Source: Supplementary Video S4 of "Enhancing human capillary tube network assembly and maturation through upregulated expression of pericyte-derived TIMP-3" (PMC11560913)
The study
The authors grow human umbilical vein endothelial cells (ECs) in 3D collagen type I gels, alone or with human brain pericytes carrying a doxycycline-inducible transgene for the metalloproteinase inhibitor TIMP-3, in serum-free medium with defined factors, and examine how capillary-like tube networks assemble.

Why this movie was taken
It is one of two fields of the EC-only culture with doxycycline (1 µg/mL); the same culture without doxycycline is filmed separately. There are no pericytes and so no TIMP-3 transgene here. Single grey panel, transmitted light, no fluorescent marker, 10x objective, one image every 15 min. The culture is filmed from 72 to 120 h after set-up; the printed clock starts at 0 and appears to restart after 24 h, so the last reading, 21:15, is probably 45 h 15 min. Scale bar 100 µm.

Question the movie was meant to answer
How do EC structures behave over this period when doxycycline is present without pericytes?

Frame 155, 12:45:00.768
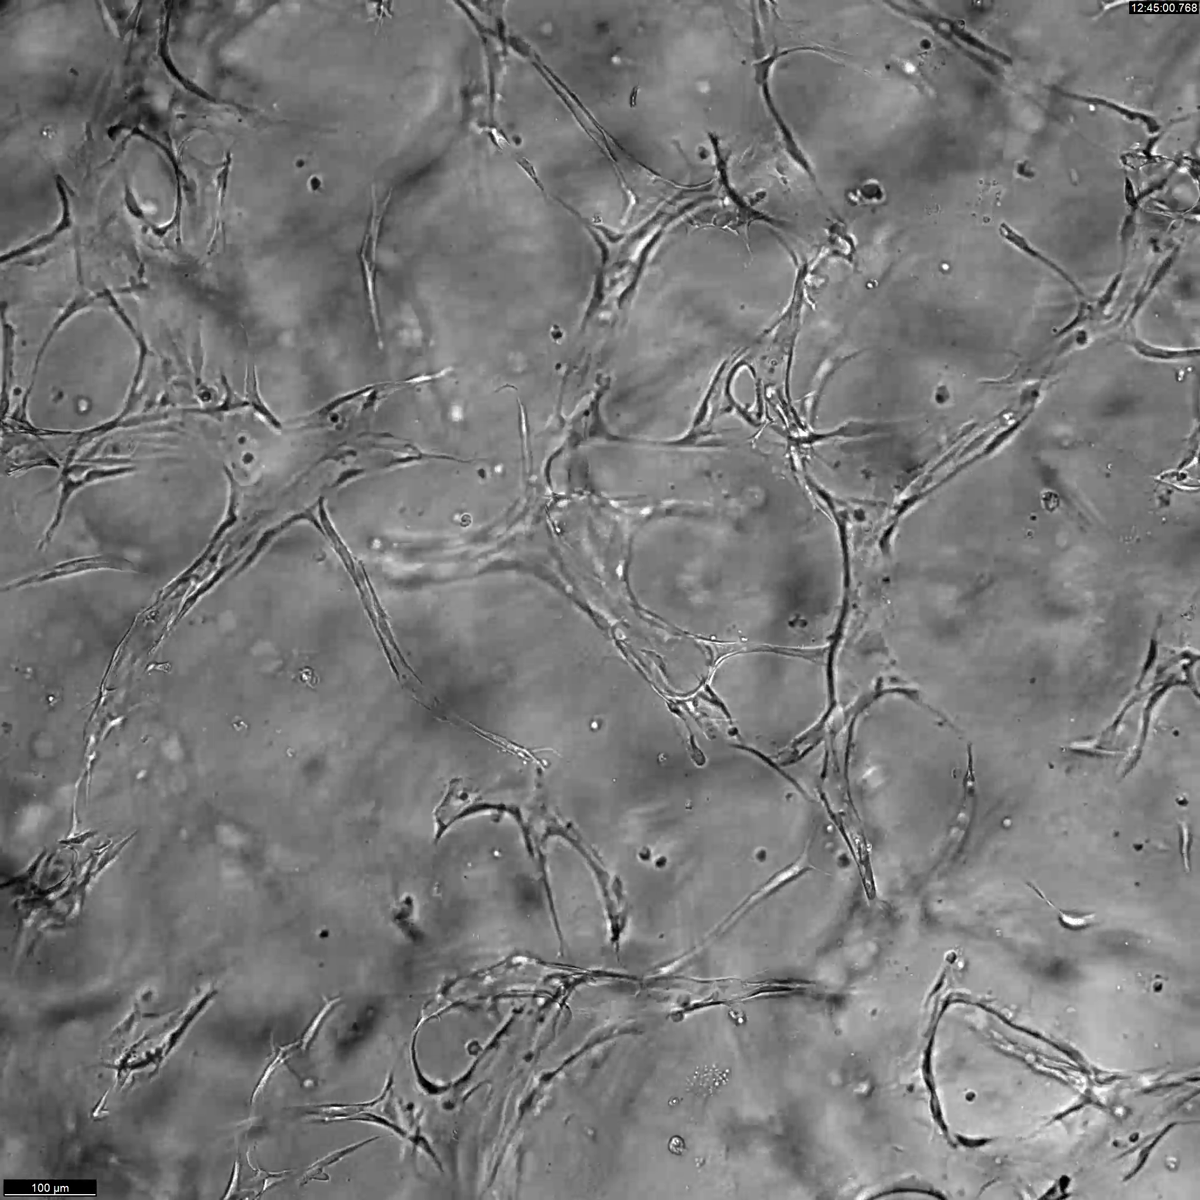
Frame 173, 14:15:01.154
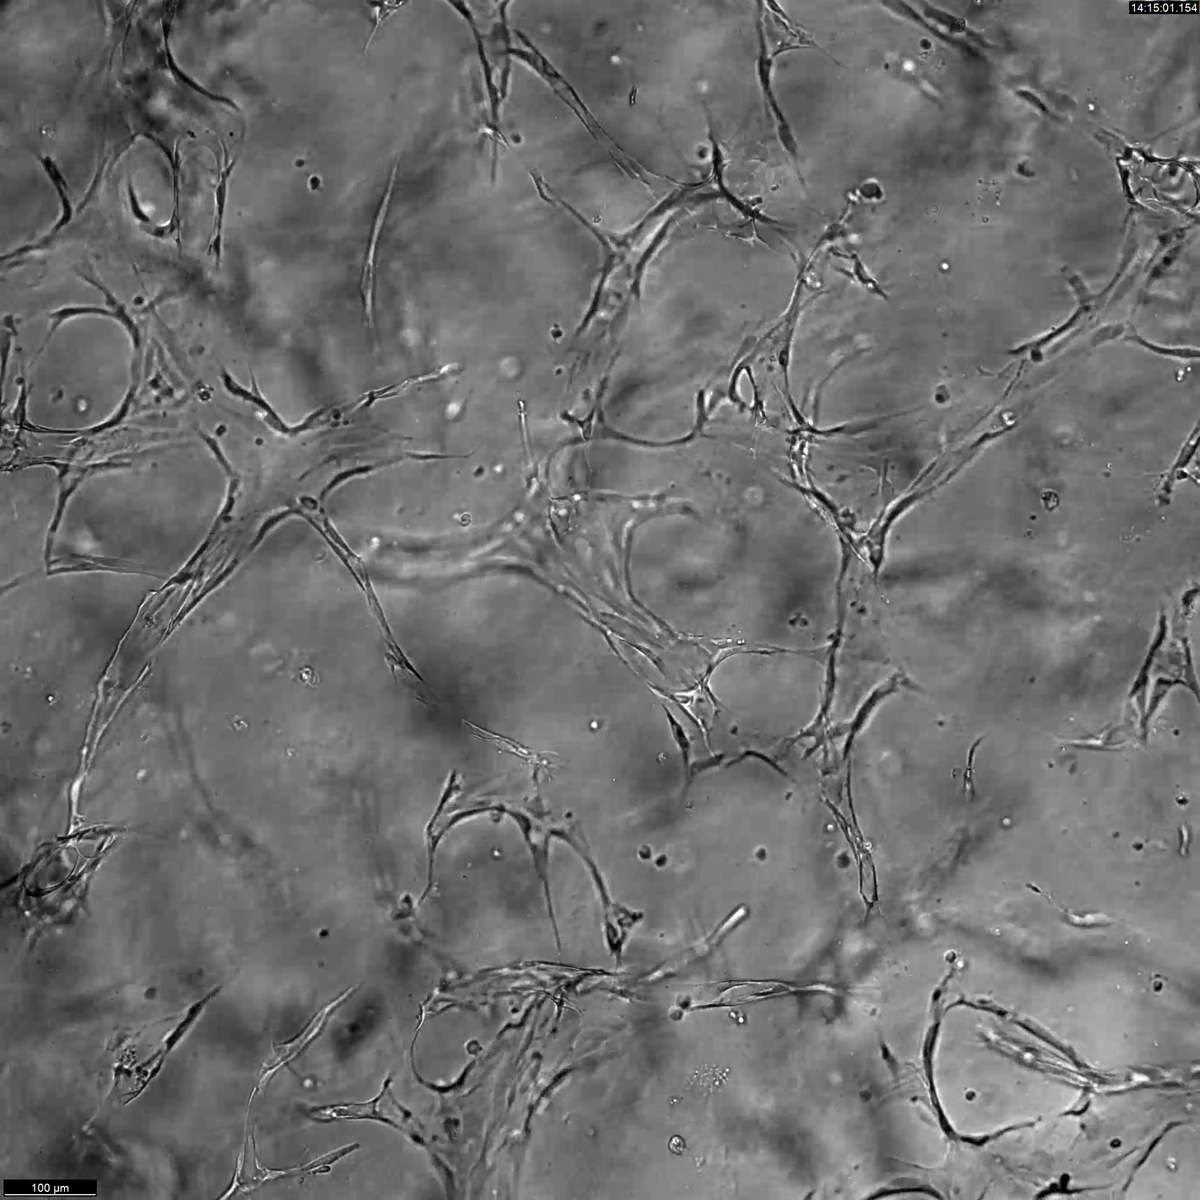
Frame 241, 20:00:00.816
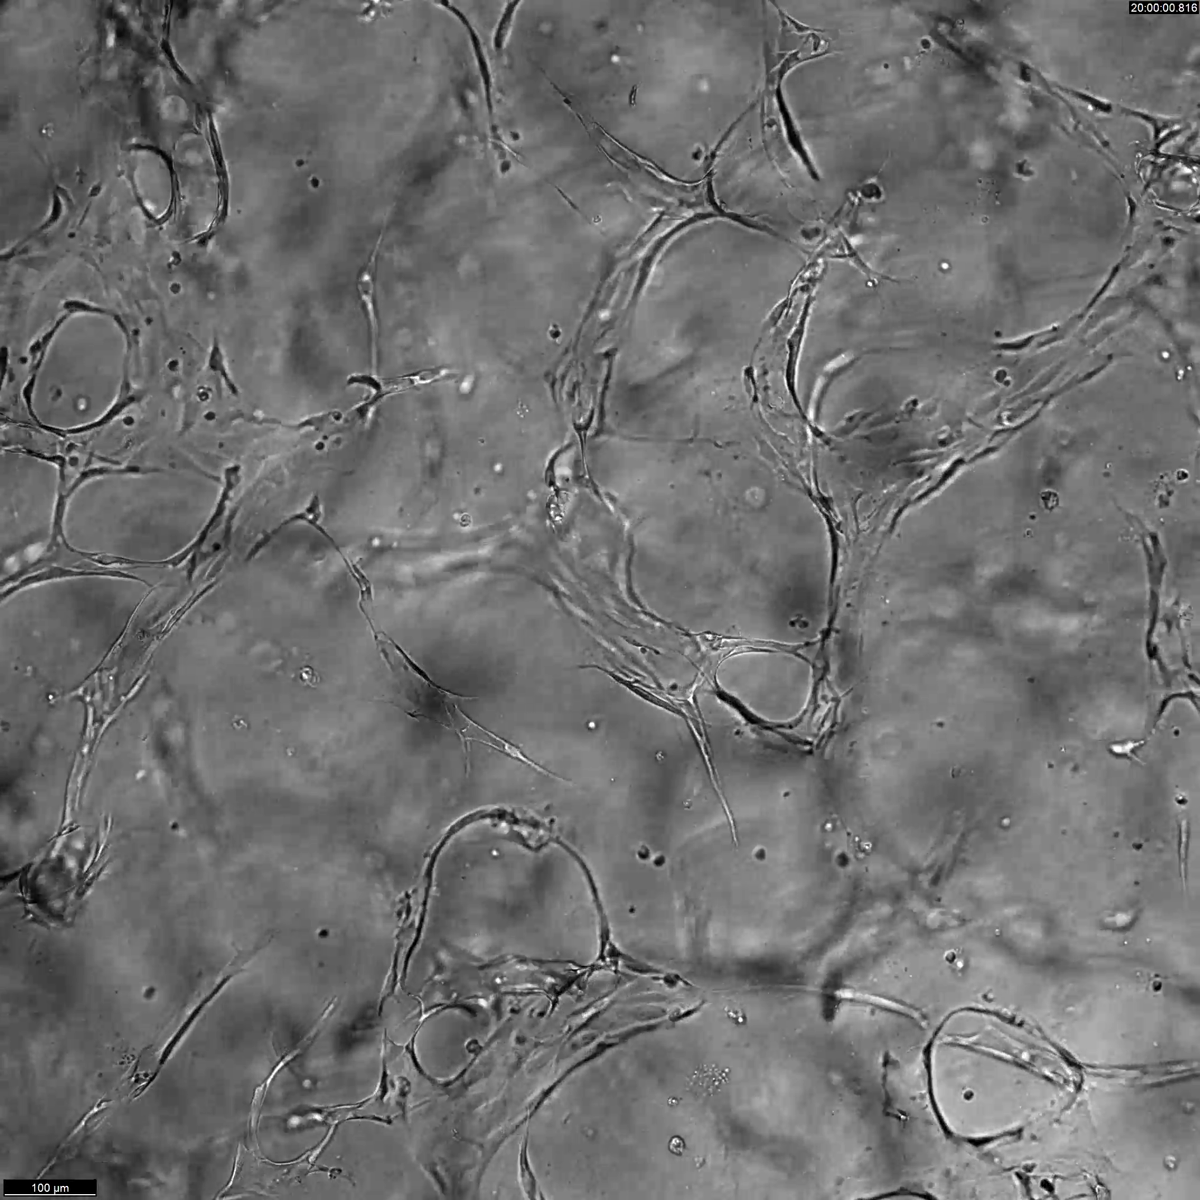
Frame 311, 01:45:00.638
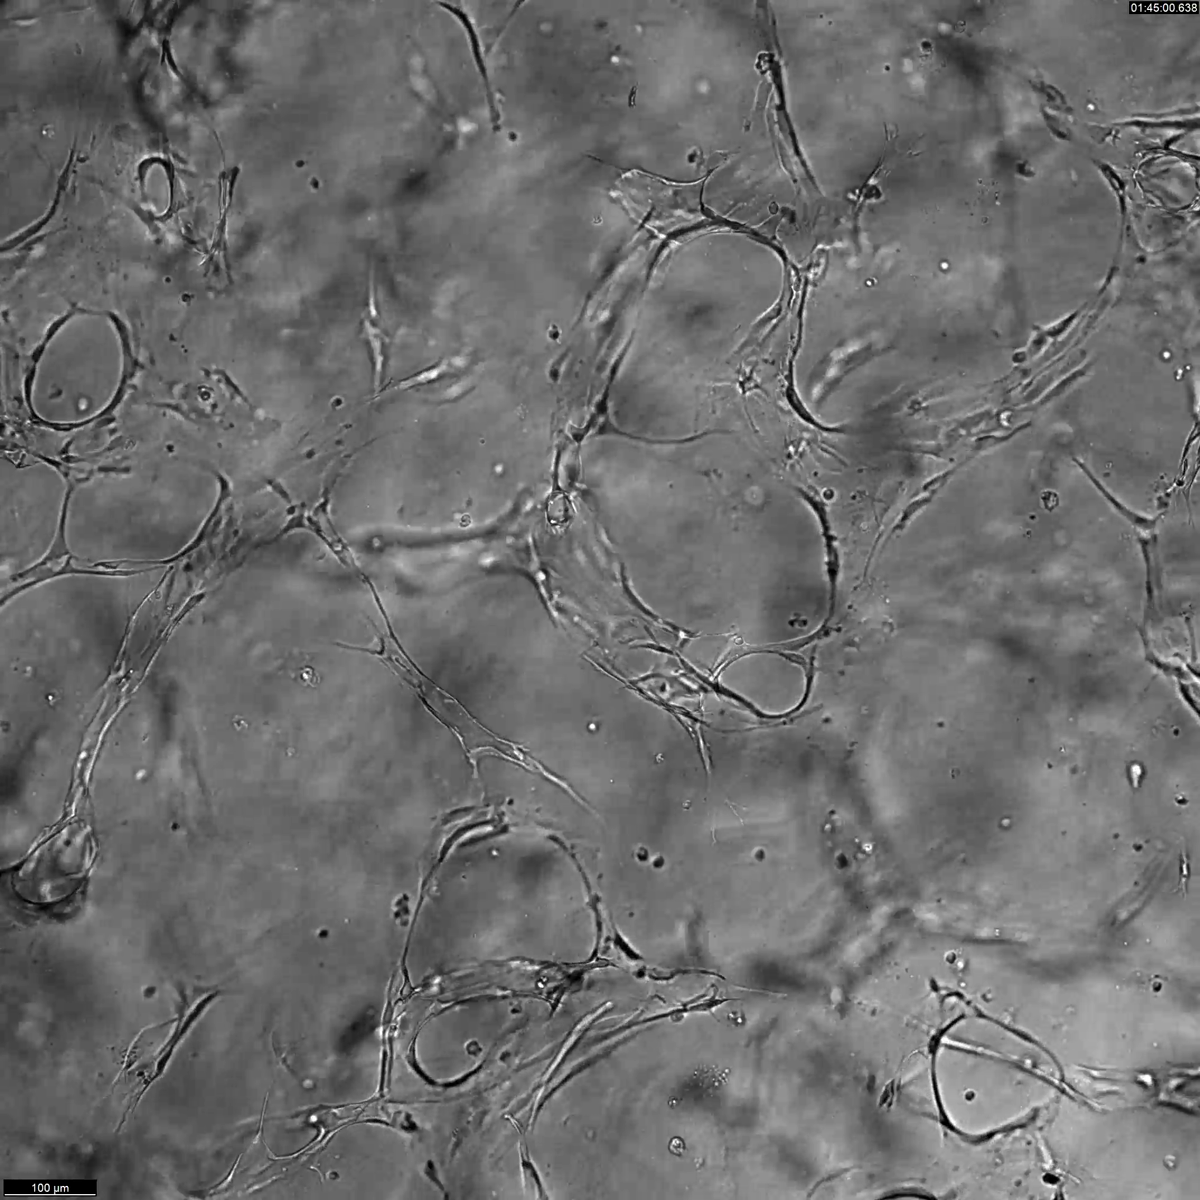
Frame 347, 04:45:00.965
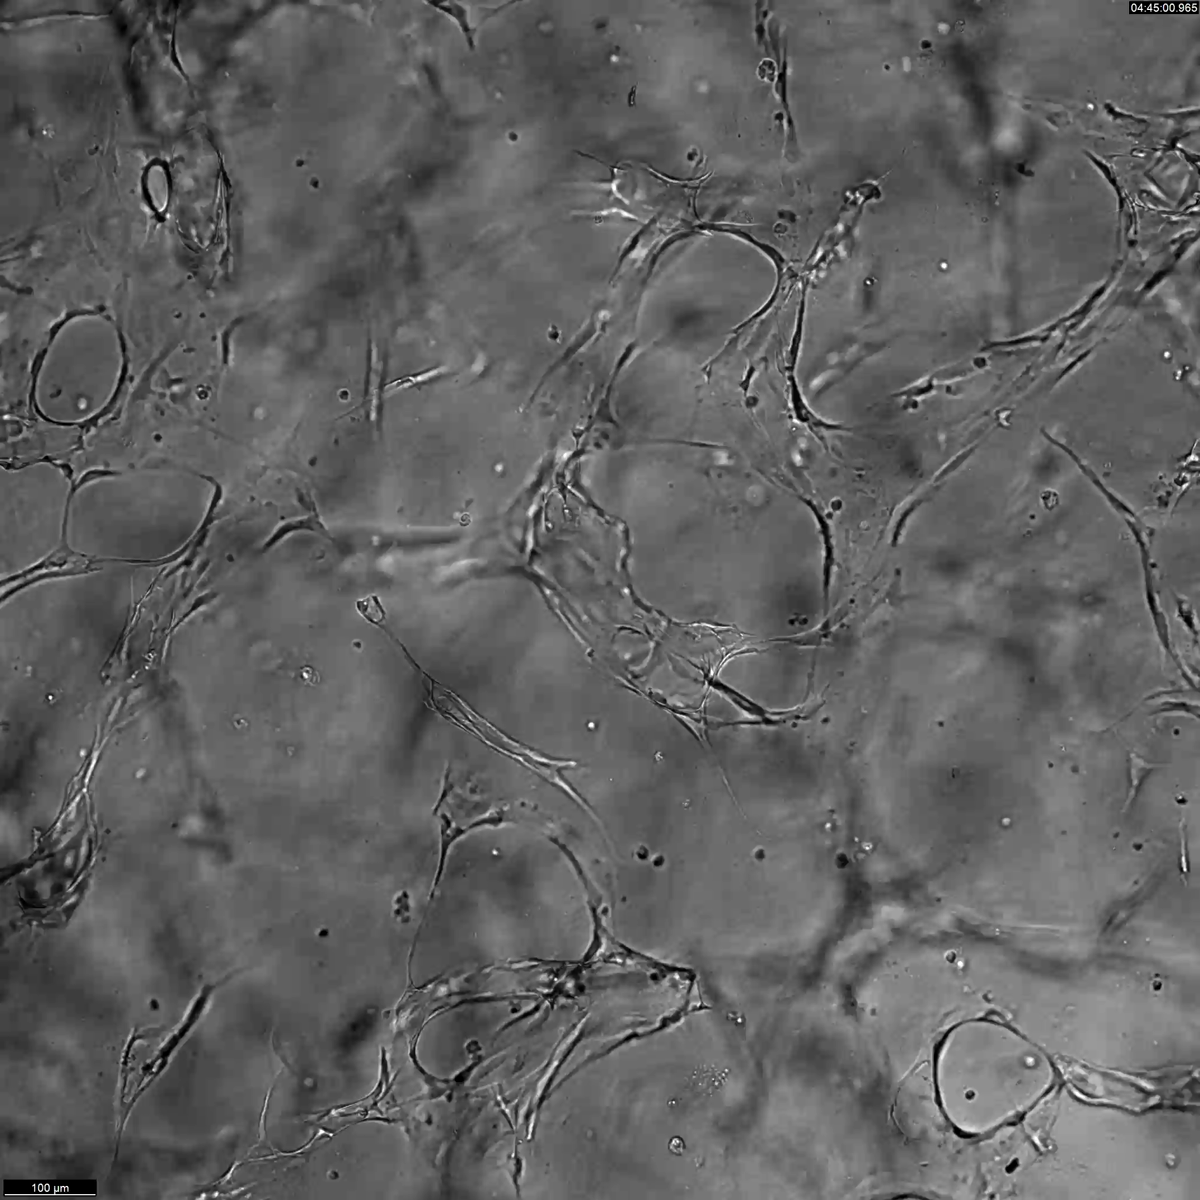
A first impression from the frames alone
The closed loop shrinks faster as it gets smaller. Once two cell ends seal this loop, its rim becomes smooth and rounded and keeps closing in while nearby spans come and go. The areas in the notes (about 17,700, 13,800 and 4,800 µm² at 12:45 on day 1, and at 01:45 and 21:15 on day 2) give mean losses of about 300 and then 460 µm²/h. The equivalent radius falls from about 75 to 66 to 39 µm, or roughly 0.7 and then 1.4 µm/h, and the last 90 min look faster still. Inference: speeding up as the radius falls fits a contractile ring with line tension better than a rim crawling inward at fixed speed. Rising proteolysis or more cells joining the rim could also do this. A cell bundle crosses the loop until about frame 342 and then withdraws, so an internal strut may have braced it early on. Three areas cannot separate these models.

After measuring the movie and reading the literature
One closing endothelial ring speeds up; others do not
In gels of blood-vessel cells without pericytes, six of six traced cell rings closed in over many hours, but only one of the four that could be traced well clearly sped up as it shrank, so the speeding up is not a general rule and does not show a contracting purse-string.

First, what is missing. No reporter, inhibitor or laser cut is available, so the cause of closure is untested. Loops in pericyte movies were not traced apart from one mesh outlined by hand, and source Figure 5 and two supplementary images were not opened before the call limit.

The first reader's observation holds for this loop. Its area falls from 18,870 to 4,753 µm². The radius shrinks at about 0.54 µm/h at first, about 1.3 by 19-28 h and 1.73 at the end; the last 90 minutes are not faster still. The early values rest on nine hand outlines with a faint lower-right rim. Area loss is nearly constant after 19 h, which constant line tension would give, and constant radial speed fits worse.

The wider interpretation does not hold. Only one of four well-traced loops clearly speeds up as it shrinks. Two fit constant radial speed better and are slowest when smallest; the third does not separate the models, although it is faster in its last quarter than in the two before. Two further loops lean towards speeding up but have three and two windows and faulty contours. Without the target, radius and speed are unrelated. The target also closes lopsidedly: its right edge moves 49 µm while its left edge moves about 4 µm. Strut release is unlikely: the rate rises at about 20 h, the strut retracts at about 27 h without a jump, and a new process lies inside during the fastest phase.

Inside the rings, four of four tested are quieter than their surroundings, and three tracked particles in two loops stay within 2-5 px while the rim approaches or passes. I read this as patches of gel that the widening endothelium closes over. The evidence is limited: a quiet region is not proof of intact gel, particles may lie in another plane, an outside particle also stays put, and the bright particle wanders before the rim arrives. Digestion, crawling over the patch and partial ring contraction all remain open.

All six traced loops shrink, two more do so by eye, and they occur with and without doxycycline. They were chosen as closing rings, and one loop in Video 3 enlarges. One mesh in Video 7 did not shrink, too little to credit pericytes or TIMP-3.

The paper reports wider EC-only tubes and shows round holes in Figure 2. The nearest paper opened, PMC4309897, already explains speeding-up closure of small epithelial gaps by curvature-dependent tension. What is left is a few closure rates in a new setting.

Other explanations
1. Contractile ring with constant line tension, about 20%. FOR: in the target, area loss is nearly constant from 19 h and the rim rounds up; V3A and V2B lean the same way on 3 and 2 windows. AGAINST: UL and V2A fit constant radial speed better (AIC 44 v 100, 13 v 31) and are slowest when smallest, though the trace is least accurate there; L does not separate the models (-0.6 v 0.2). Without the target, radius and speed are unrelated in pooled 4 h windows (rho -0.19, p 0.34; windows in a loop are not independent and L and UL windows are noisy). The target's left edge is nearly still, unless it is anchored. A ring adding to the smooth rim is not excluded.
2. Strut bracing the loop, about 10%. AGAINST: the rate rises at about 20 h, before the strut retracts at about 27 h; no jump follows (1.22 µm/h at 28-32 h); a new process lies across the loop at frames 463-545 in the fastest phase. Limit: the early rate rests on 4 hand-traced points.
3. Proteolysis or cell recruitment rising with time, about 20% as a local effect. A culture-wide rise is not seen: UL slows over the same hours. Proteolysis itself is untested.
4. Focus change or drift, below 5%: fixed particles stay in place.

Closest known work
Nearest paper opened: PMC4309897 (passages). Epithelial purse-string over a non-adherent gap; a tension that grows with curvature explains closure speeding up in 100 µm gaps and failure at 200 µm. Same: a round closing rim that speeds up, as in our target. Differs: flat epithelium with force measurement; here 3 of 4 well-traced endothelial loops do not clearly speed up. Left as new: only the closure rates of a few endothelial loops in 3D collagen.
PMC11560913 (source, opened in part): same cultures, widened tubes, round holes.
PMC11767722 (passages): HUVEC lumen networks in fibrin-collagen under perfusion, staged by lumen area; no single-loop closure rate in the passages read.
Abstracts only, not opened: PMC10706262 and PMC6026200 (zebrafish intercapillary meshes and pillars), PMC4510701 and PMC8126771 (gap geometry and asymmetric closure).

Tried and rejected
Results that went against my reading: target kinetics favour constant dA/dt or steeper; loop L is faster in its last quarter than in the two before; V3A (0.63, 2.95, 2.24 µm/h) and V2B (1.62, 2.29) lean towards speeding up; the particle outside the target stays put and the bright particle wanders before the rim passes; one loop in Video 3 enlarges.
Discarded: the automatic target trace before 28 h; tracking of the far outside particle, with low match scores; the Video 1 loop, cut by the frame edge, used by eye only. V3A and V2B early contours are faulty.
No size law over six loops (rho -0.22, p 0.19). Two searches on endothelial loop closure returned little of relevance.
Not run, no calls left: repeat outlines of the early target, a census of all loops, loop tracing in pericyte movies, Figure 5 and supplementary images.

